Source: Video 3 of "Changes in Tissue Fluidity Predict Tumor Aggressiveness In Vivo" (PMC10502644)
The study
The authors combine published magnetic resonance elastography of patients' tumours, elastography of collagen gels, and live microscopy of tumour pieces, to ask how cell behaviour and surrounding matrix relate to the stiffness and fluidity of a tissue.

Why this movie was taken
It is one of four live recordings of pieces of one primary human tumour, a stage 2 invasive ductal breast carcinoma from a 48-year-old woman. The four show different regions and situations; which one this file shows is not stated in the text available. The tissue was cut by hand into millimetre-sized pieces, kept in culture medium and stained with live dyes: DNA in red (SPY650-DNA, nuclei) and F-actin in green (SPY555-Actin). Spinning disc confocal, 3D stacks; the methods give one stack every 10 min over 12 h, but the span of this movie is not stated and no clock is printed. It is a single panel, probably a projection of the stack. Scale bar 50 µm.

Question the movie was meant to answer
Do cells inside a living piece of tumour change position over hours, and does this depend on where they are?

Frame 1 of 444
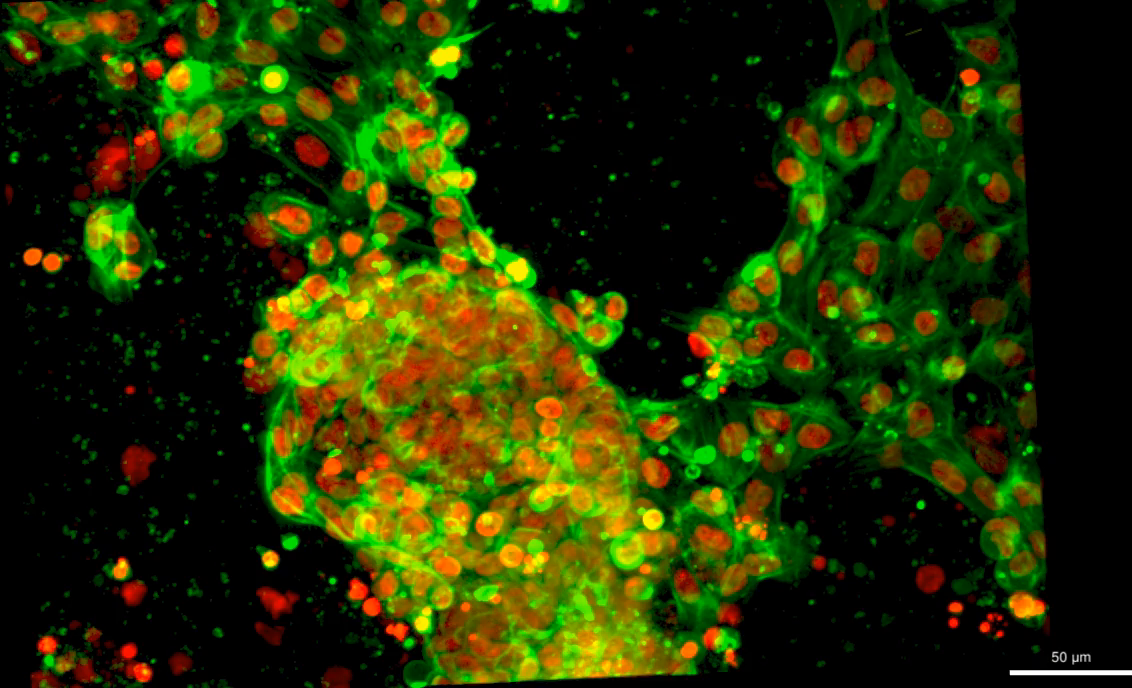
This is living tissue from an invasive ductal breast carcinoma, in which cells are held by cadherin junctions and by adhesion to matrix, and use actomyosin both to pull on each other and to crawl. A cell deep in a tissue can move only if its neighbours let it squeeze past, so packing, cell shape and adhesion together decide whether the tissue behaves more like a solid or a fluid. By following nuclei (SPY650-DNA) and F-actin (SPY555-Actin), the experiment asks whether cells exchange places and whether location matters.

At the start, the piece combines two arrangements. A thick mass, probably a carcinoma nest, packs its nuclei so closely that they overlap in projection, and F-actin-rich, partly elongated cells line parts of its border. Thinner sheets connect to it, where cells spread out with larger, well-separated nuclei and stress fibres; actin bundles along their concave free edges suggest tension. These dyes cannot tell carcinoma cells from fibroblasts. A small cluster with about three nuclei sits apart, apparently joined to a sheet by a thin actin strand. Nuclei and fragments lacking clear F-actin are probably dead cells, perhaps from cutting. One frame cannot show which region is moving.

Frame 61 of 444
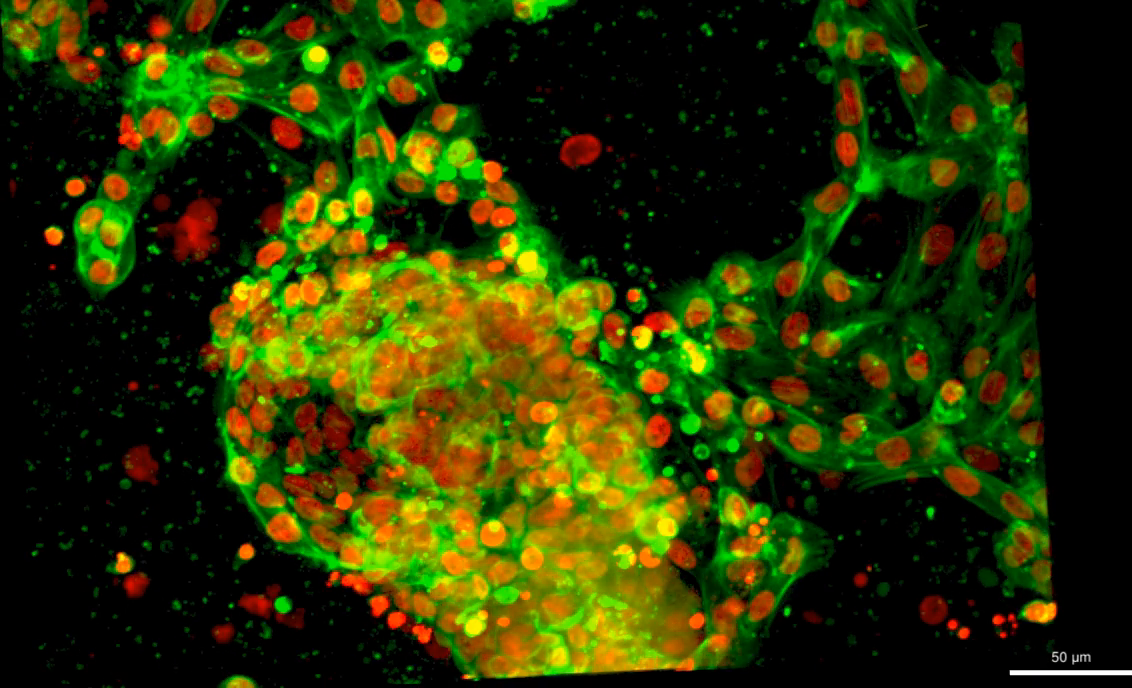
Cells are rearranging at the margins of both the mass and the sheets. The mass's outer flank, facing away from the larger sheet, moves outward by one to two nuclear diameters (roughly 19 µm at mid-height) past nearly stationary debris, so stage drift cannot explain it. The lowest part shifts slightly the opposite way, by less than half a nucleus, so spreading, shear and slow turning may combine. Bright interior nuclei hold roughly steady relative to each other, although overlap makes exchanges there hard to judge.

Behind that flank's F-actin-rich rim, a small patch of dim, oval nuclei with little F-actin, present from the start, becomes wider and easier to read. It is probably a deeper or thinner cell layer being uncovered as the cells above thin or part.

The sheets are remodelling too: gaps open inside the larger one, leaving strands with elongated nuclei aligned along actin bundles, as contractile tension would produce. The outlying cluster, once tethered by a thin strand, now connects through a broader, nucleated bridge. A small group on the mass's opposite edge flattens into its border while the cleft to the larger sheet fills with cells, which suggests adhesion and crawling acting together.

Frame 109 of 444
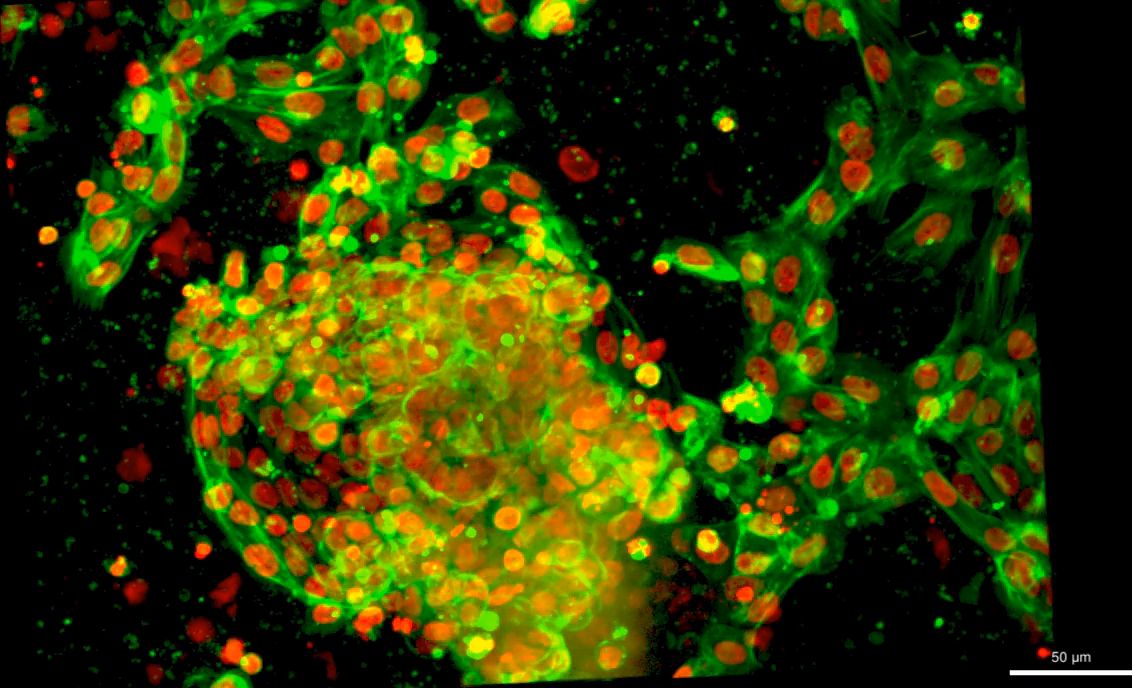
The larger sheet pulls apart and rearranges faster than the cells inside the mass visibly change places. Its first failure is at the top: the strand of elongated nuclei bounding its upper hole lets go of the cells above, then shortens and thickens, as released tension would produce. Then, where the sheet met the mass, a second gap opens. One F-actin-rich cell stays stretched at the new free edge while its neighbours draw back into a cord of nuclei, and a thin actin tether behind it stretches and disappears. Contraction probably outpulled local adhesion. The link persists lower down, so the cleft filling noted earlier was only partial or temporary. Other holes in the sheet widen, leaving multicellular strands.

The mass broadens by about another one to two nuclear diameters on its outer flank, past nearly stationary debris, as the arch above it settles in and its gap fills with nuclei. Spreading and cell recruitment could both contribute.

The outlying cluster is now the tip of a thick chain of cells. A compact-DNA cell beside the gap stays rounded, with an actin-rich bleb and no separating daughters, so it is more likely dying than dividing.

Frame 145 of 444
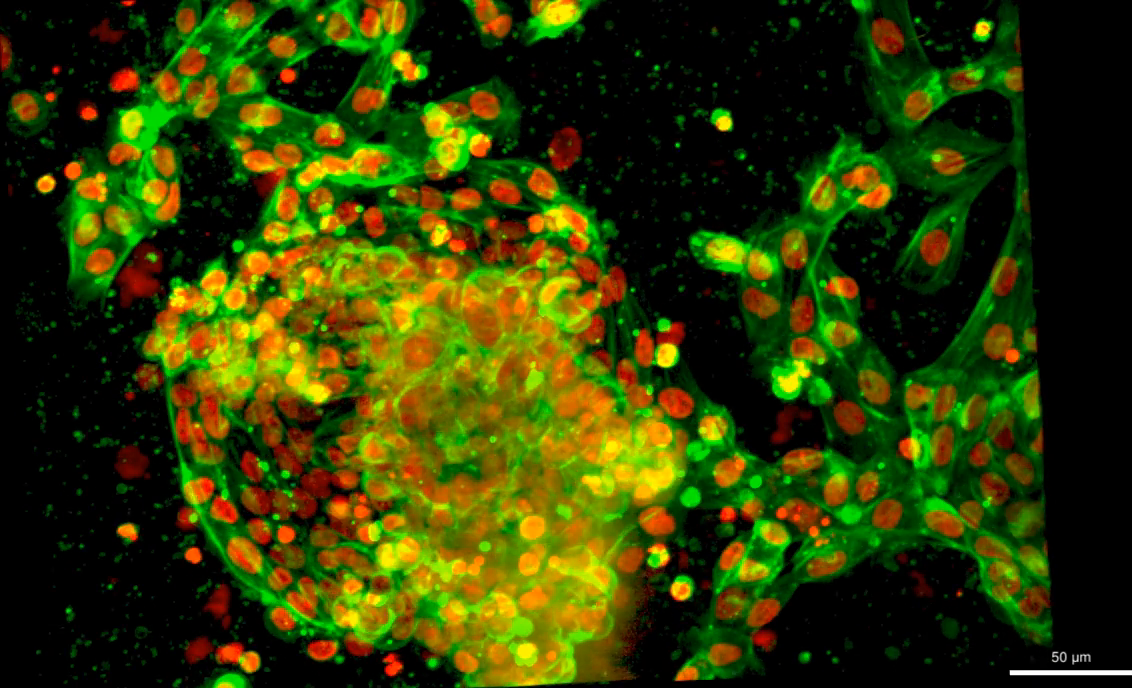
Cells at the margins and in the sheets keep changing partners, while the core of the mass mostly keeps its arrangement. The cord that pulled away from the mass now also loses its broad link to the strand above. Its end gathers into a compact, F-actin-rich knob of a few nuclei, as expected when a tissue under tension loses an anchor and recoils. The elongated cell at the gap shortens early on, leaving behind a compact DNA body that had lain at its tip, but stays attached to the cord. The gap cuts deeper, leaving a narrower multicellular bridge to the mass.

The mass's outer flank advances about another nuclear diameter. Behind its rim, the zone of dim, separated nuclei enlarges, so the mass is probably thinning as it spreads, although fading deeper cells could look similar. Above, the arch flattens into a taut actin-rich band, with nuclei filling the space beneath.

The blebbing cell travels with the cord and still forms no daughters, which supports death over division.

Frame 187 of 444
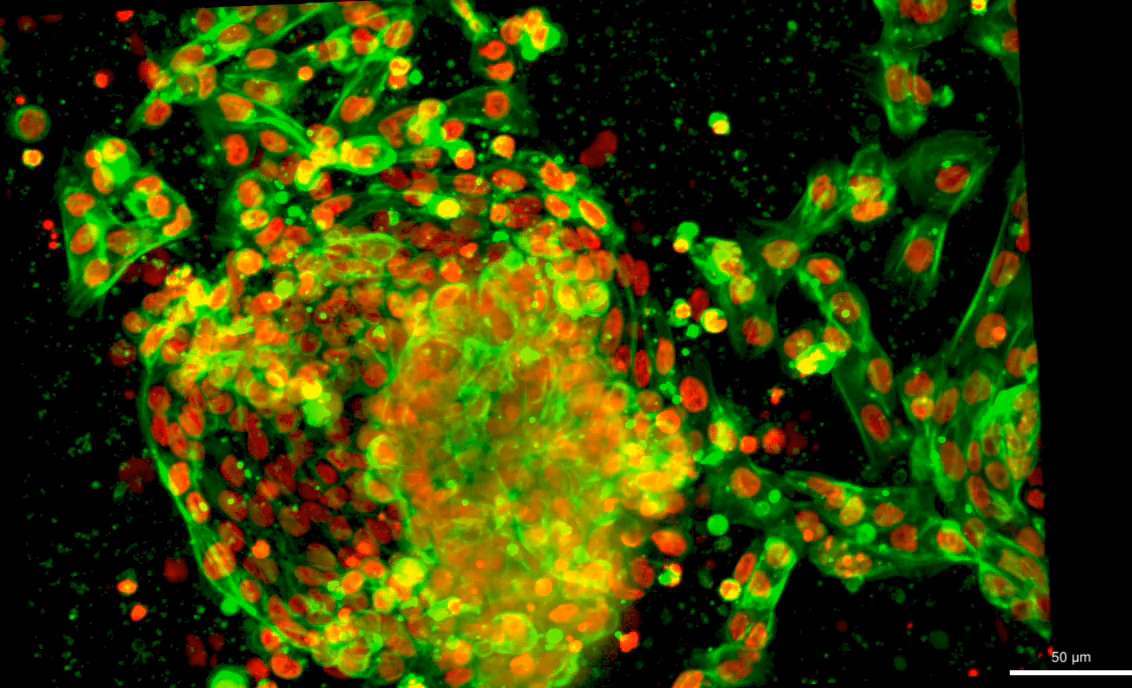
The thin sheets are now being rewired by tension: some links fail while others form. Beside the gap, the cord narrows and a hole opens inside it, leaving a nearly single-file strand beside an actin-rich stump. Part-way through, the knob at its tip meets a thin arm of a spread cell. That cell then lets go of neighbouring strands and extends a broad F-actin-rich fringe, so recoil is followed by re-attachment. The outlying chain folds into a compact group, and at the end of the interval its remaining link to the tissue above gives way, so that connection was temporary. The rewiring is spread through the interval, and no single step moves the cells unusually far.

In the mass, the outer rim gains about another nuclear diameter and the zone of dim, separated nuclei behind it widens against a still crowded core. Individual nuclei are now readable there, supporting thinning by spreading over simple fading.

The blebbing cell's large bleb swells, then is gone; no daughters appear, so death remains likelier.

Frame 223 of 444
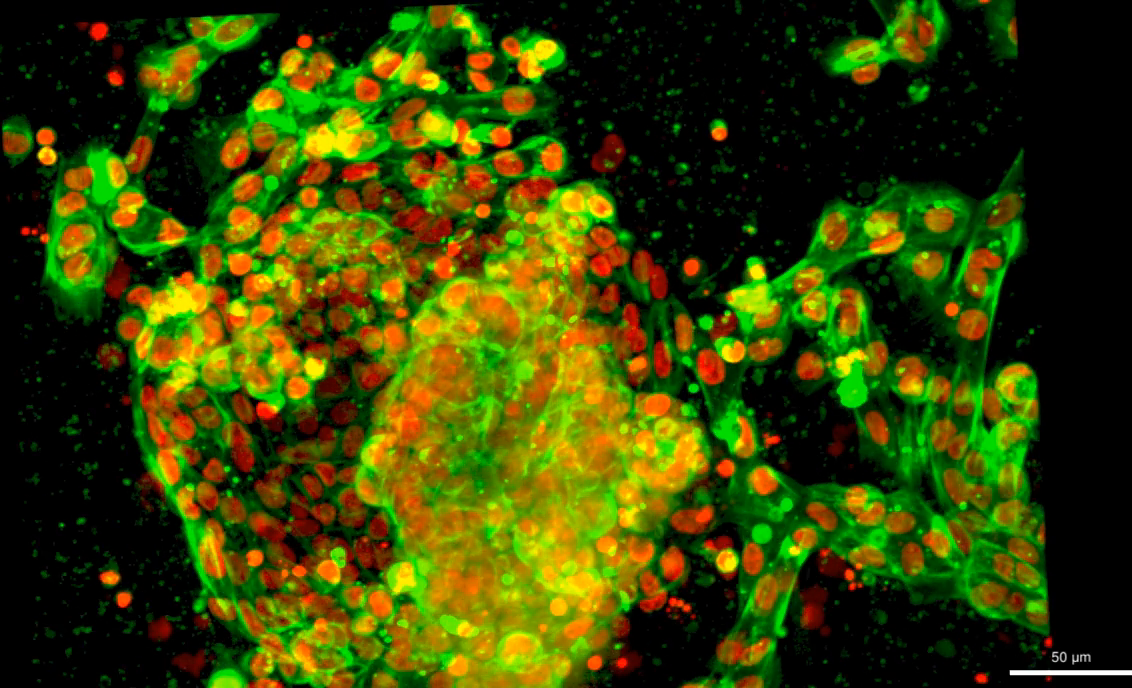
The sheet is reconnecting as well as breaking. The spread cells beyond the former knob bring their edge onto the neighbouring elongated strand and join it, closing the cord into a loop around a cell-free hole. F-actin bundles then line the loop's free edge, as expected if new adhesions let it carry tension. Before that, a separate group with two nuclei briefly meets the loop by a thin actin-rich tail, then lets go and draws back, so touching alone does not secure a junction. The outlying cluster also elongates and regains thin, nucleated links to the tissue, while the sheet above the mass splits and its cells bunch together.

The mass's outer rim gains little beyond the local debris shift, so spreading has probably slowed; its crowded core gains a smoother, more rounded border.

The blebbing cell's bleb was not finally lost, as I implied: it comes and goes, then re-forms. Its DNA now breaks into beads, strengthening the case for apoptosis.

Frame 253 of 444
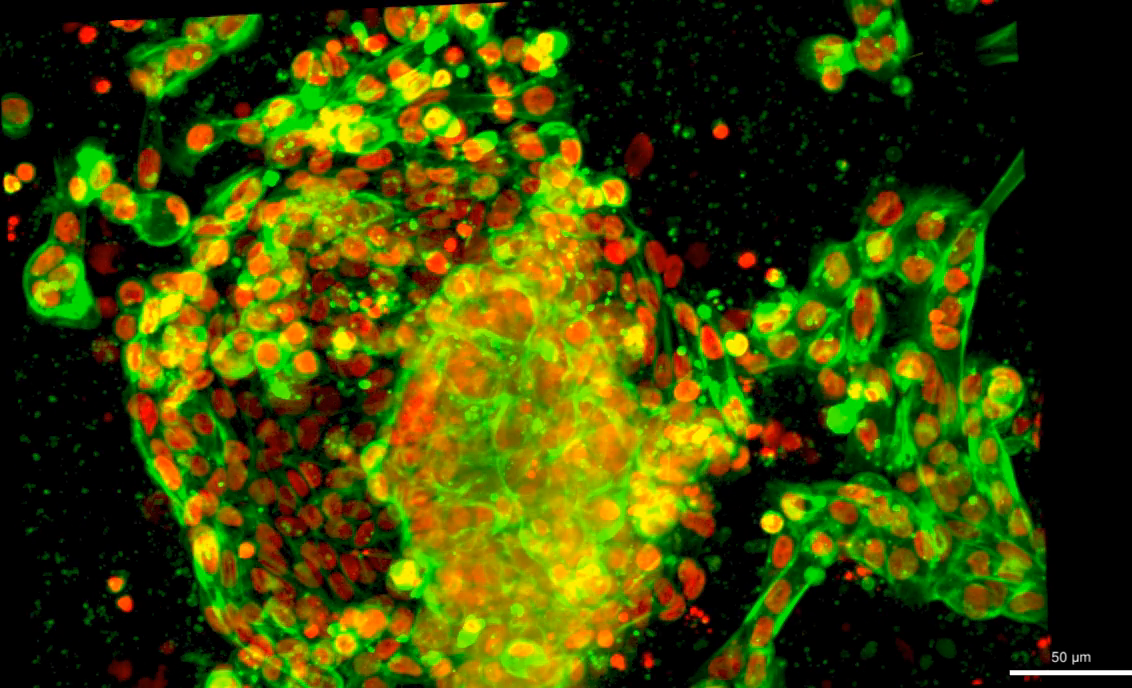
The mass and the larger sheet lose their lower connection: a one-to-two-cell strand fails where an F-actin-rich cell met the sheet's corner. The sheet's end then draws back and rounds up, with F-actin lining its new free edge, as expected if contractile tension outpulled the junction. The F-actin-rich cell stays anchored above, while a crowded lobe of the mass broadens outward to meet it, although the opposite rim hardly moves. Nuclei without clear F-actin gather in the opening and are probably dead cells.

The closed loop shortens its arch, and its hole narrows as nuclei crowd around it. Such inward pulling fits a contractile edge, though crawling could contribute. Its corner cell body withdraws, leaving a thin actin tail still attached outward.

The outlying cluster thins to a neck while two nuclei move into its rounded end. In the chain between it and the mass, an F-actin-poor compartment about 20 µm wide rounds up and presses a nucleus against its edge; it could be a vacuole, a lumen or stress-related swelling. The blebbing cell keeps its bleb and DNA beads, without daughters.

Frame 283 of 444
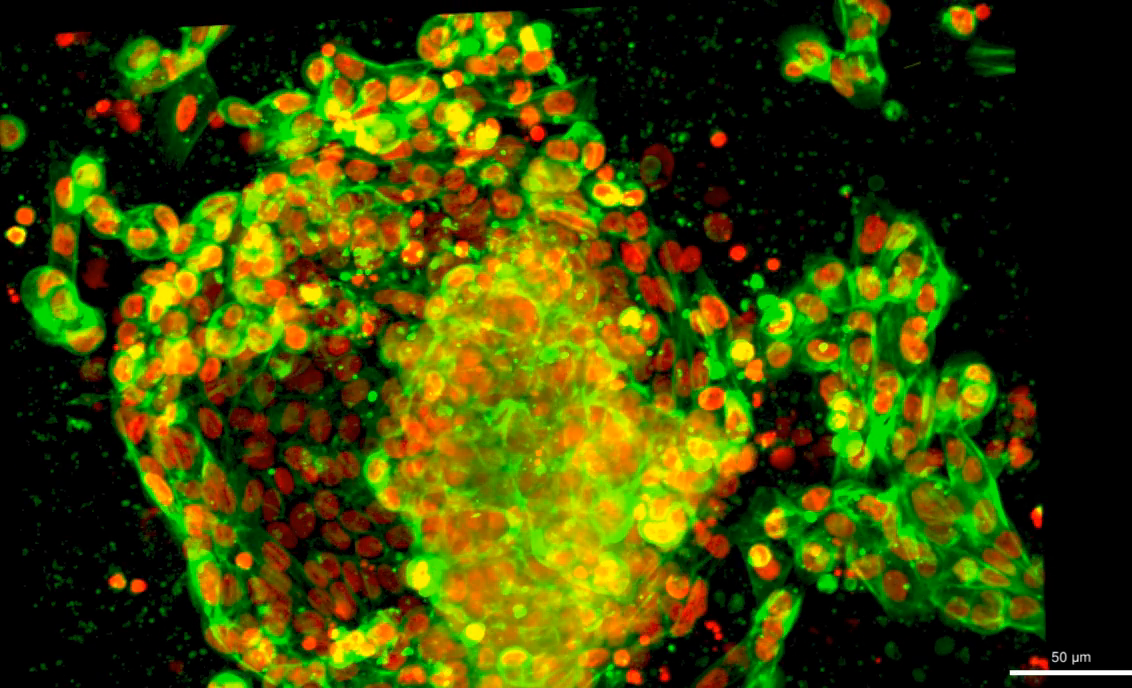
The larger sheet loses two mechanical anchors late in this interval. The actin tail that held its outer corner first thins, then detaches; the pointed corner rounds up, its long straight F-actin edge shortens into a curve, and nuclei crowd into the former hole. The strand below then loses the taut F-actin cable joining it to the sheet, and its end shortens and rounds. It is not fully free: a thinly spread cell still bridges it to the sheet. Both recoils fit contractility outpulling adhesion, as before, although no forces were measured.

Adhesion and spreading continue in parallel. The sheet's recently rounded end puts a thin fringe back toward the mass, and the cells around the actin-rich stump appear to reach the lower sheet. On the opposite side, a cell leaves the arch above the mass and flattens into a broad, thin cell. Next to it, a long thin cell loses its upper anchor and appears to snap down onto the chain, where the F-actin-poor compartment shrinks at the same time.

The mass's rim advances only about half a nuclear diameter while the zone of dim nuclei persists. The blebbing cell's bleb shrinks beside its DNA beads, again without daughters.

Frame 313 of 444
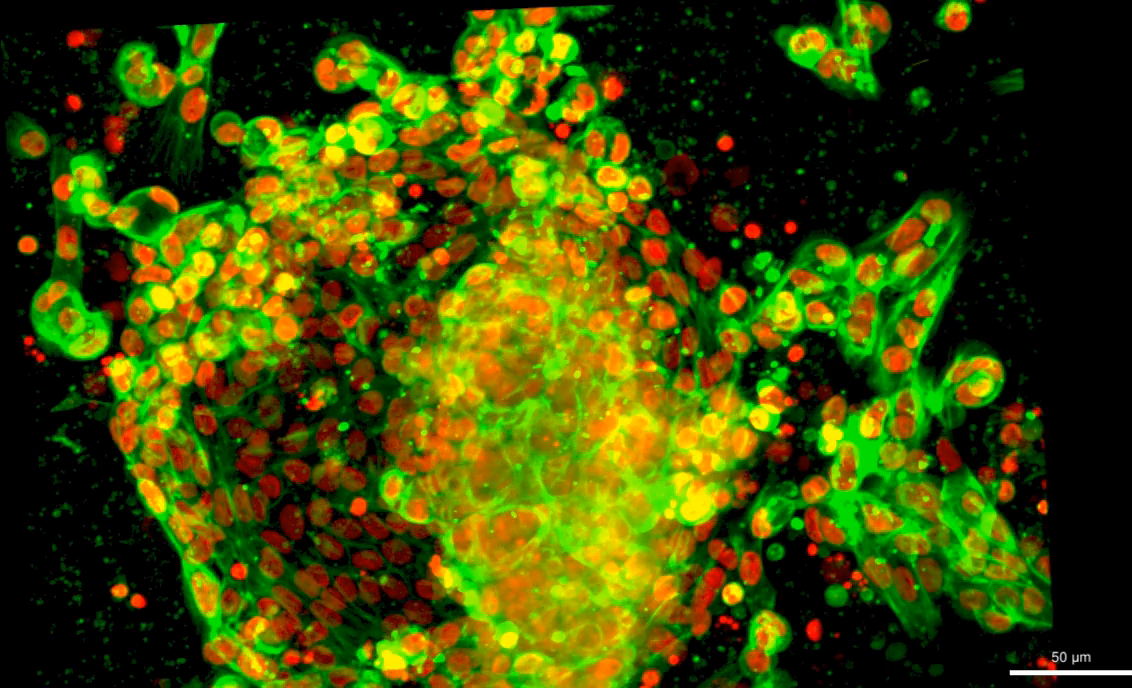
The larger sheet is shifting its load paths. The cells around the actin-rich stump fuse with the lower sheet through a thick F-actin column, while their inner link to the collapsed loop above thins and then breaks late, leaving only a narrow neck. The loop, recently rounded, stretches into a point with nuclei and F-actin bundles aligned along its straightened outer edge, so its recoil was reversible. Probably new adhesions at its tip let contractile cells pull against them. The loop's cells also close up against the mass's flank, restoring contact there.

In the mass, the crowded core draws farther from the opposite rim, exposing more dim nuclei. These are intact ovals, some aligned with faint F-actin fibres, which favours a thin layer of living cells.

In the chain on that side, the rounded, F-actin-poor compartment that had shrunk swells again to about its earlier size and flattens the nucleus at its edge. Such reversibility argues against a steadily growing vacuole, although its nature stays open. Nearby, the cell that flattened earlier projects a fan of F-actin fibres, consistent with crawling.

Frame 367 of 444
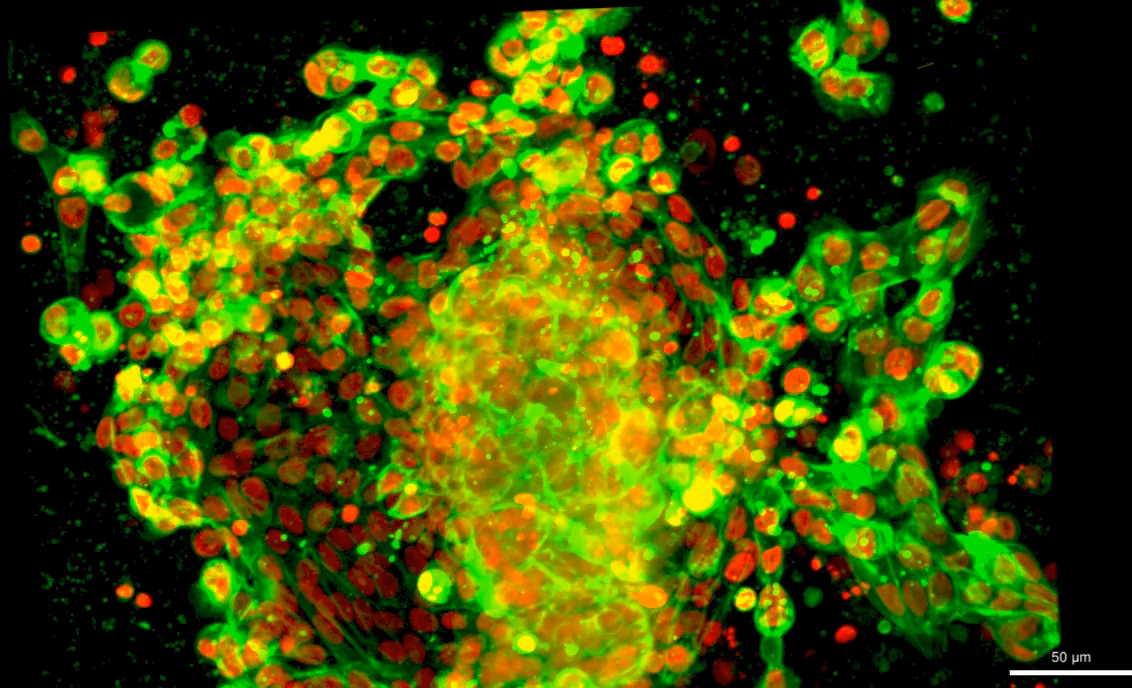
The thin part of the mass is now tearing under what is probably its own contractile tension. A hole opens between the crowded upper lobe and the core, then rounds out as the cells around it draw back; nuclei and F-actin align along its edge, and only compact, probably dead nuclei remain inside. Late in the interval the long F-actin-rich outer rim also breaks. Cells above the notch bunch into a rounded group while nearby debris barely moves, so the rim was probably under tension. Cell death could have weakened either site.

The cell with the F-actin fan does not crawl away, as I implied: it abruptly retracts and rounds up, and a compact cell joins the margin there. Beside it, a nucleus with a large transient bleb is more likely dying. The outlying cluster also loses its link again, leaving a thin tail on its former neighbour.

In the larger sheet, the neck between loop and lower sheet thickens as nuclei enter it, and lower cells appear to regain contact with the mass.

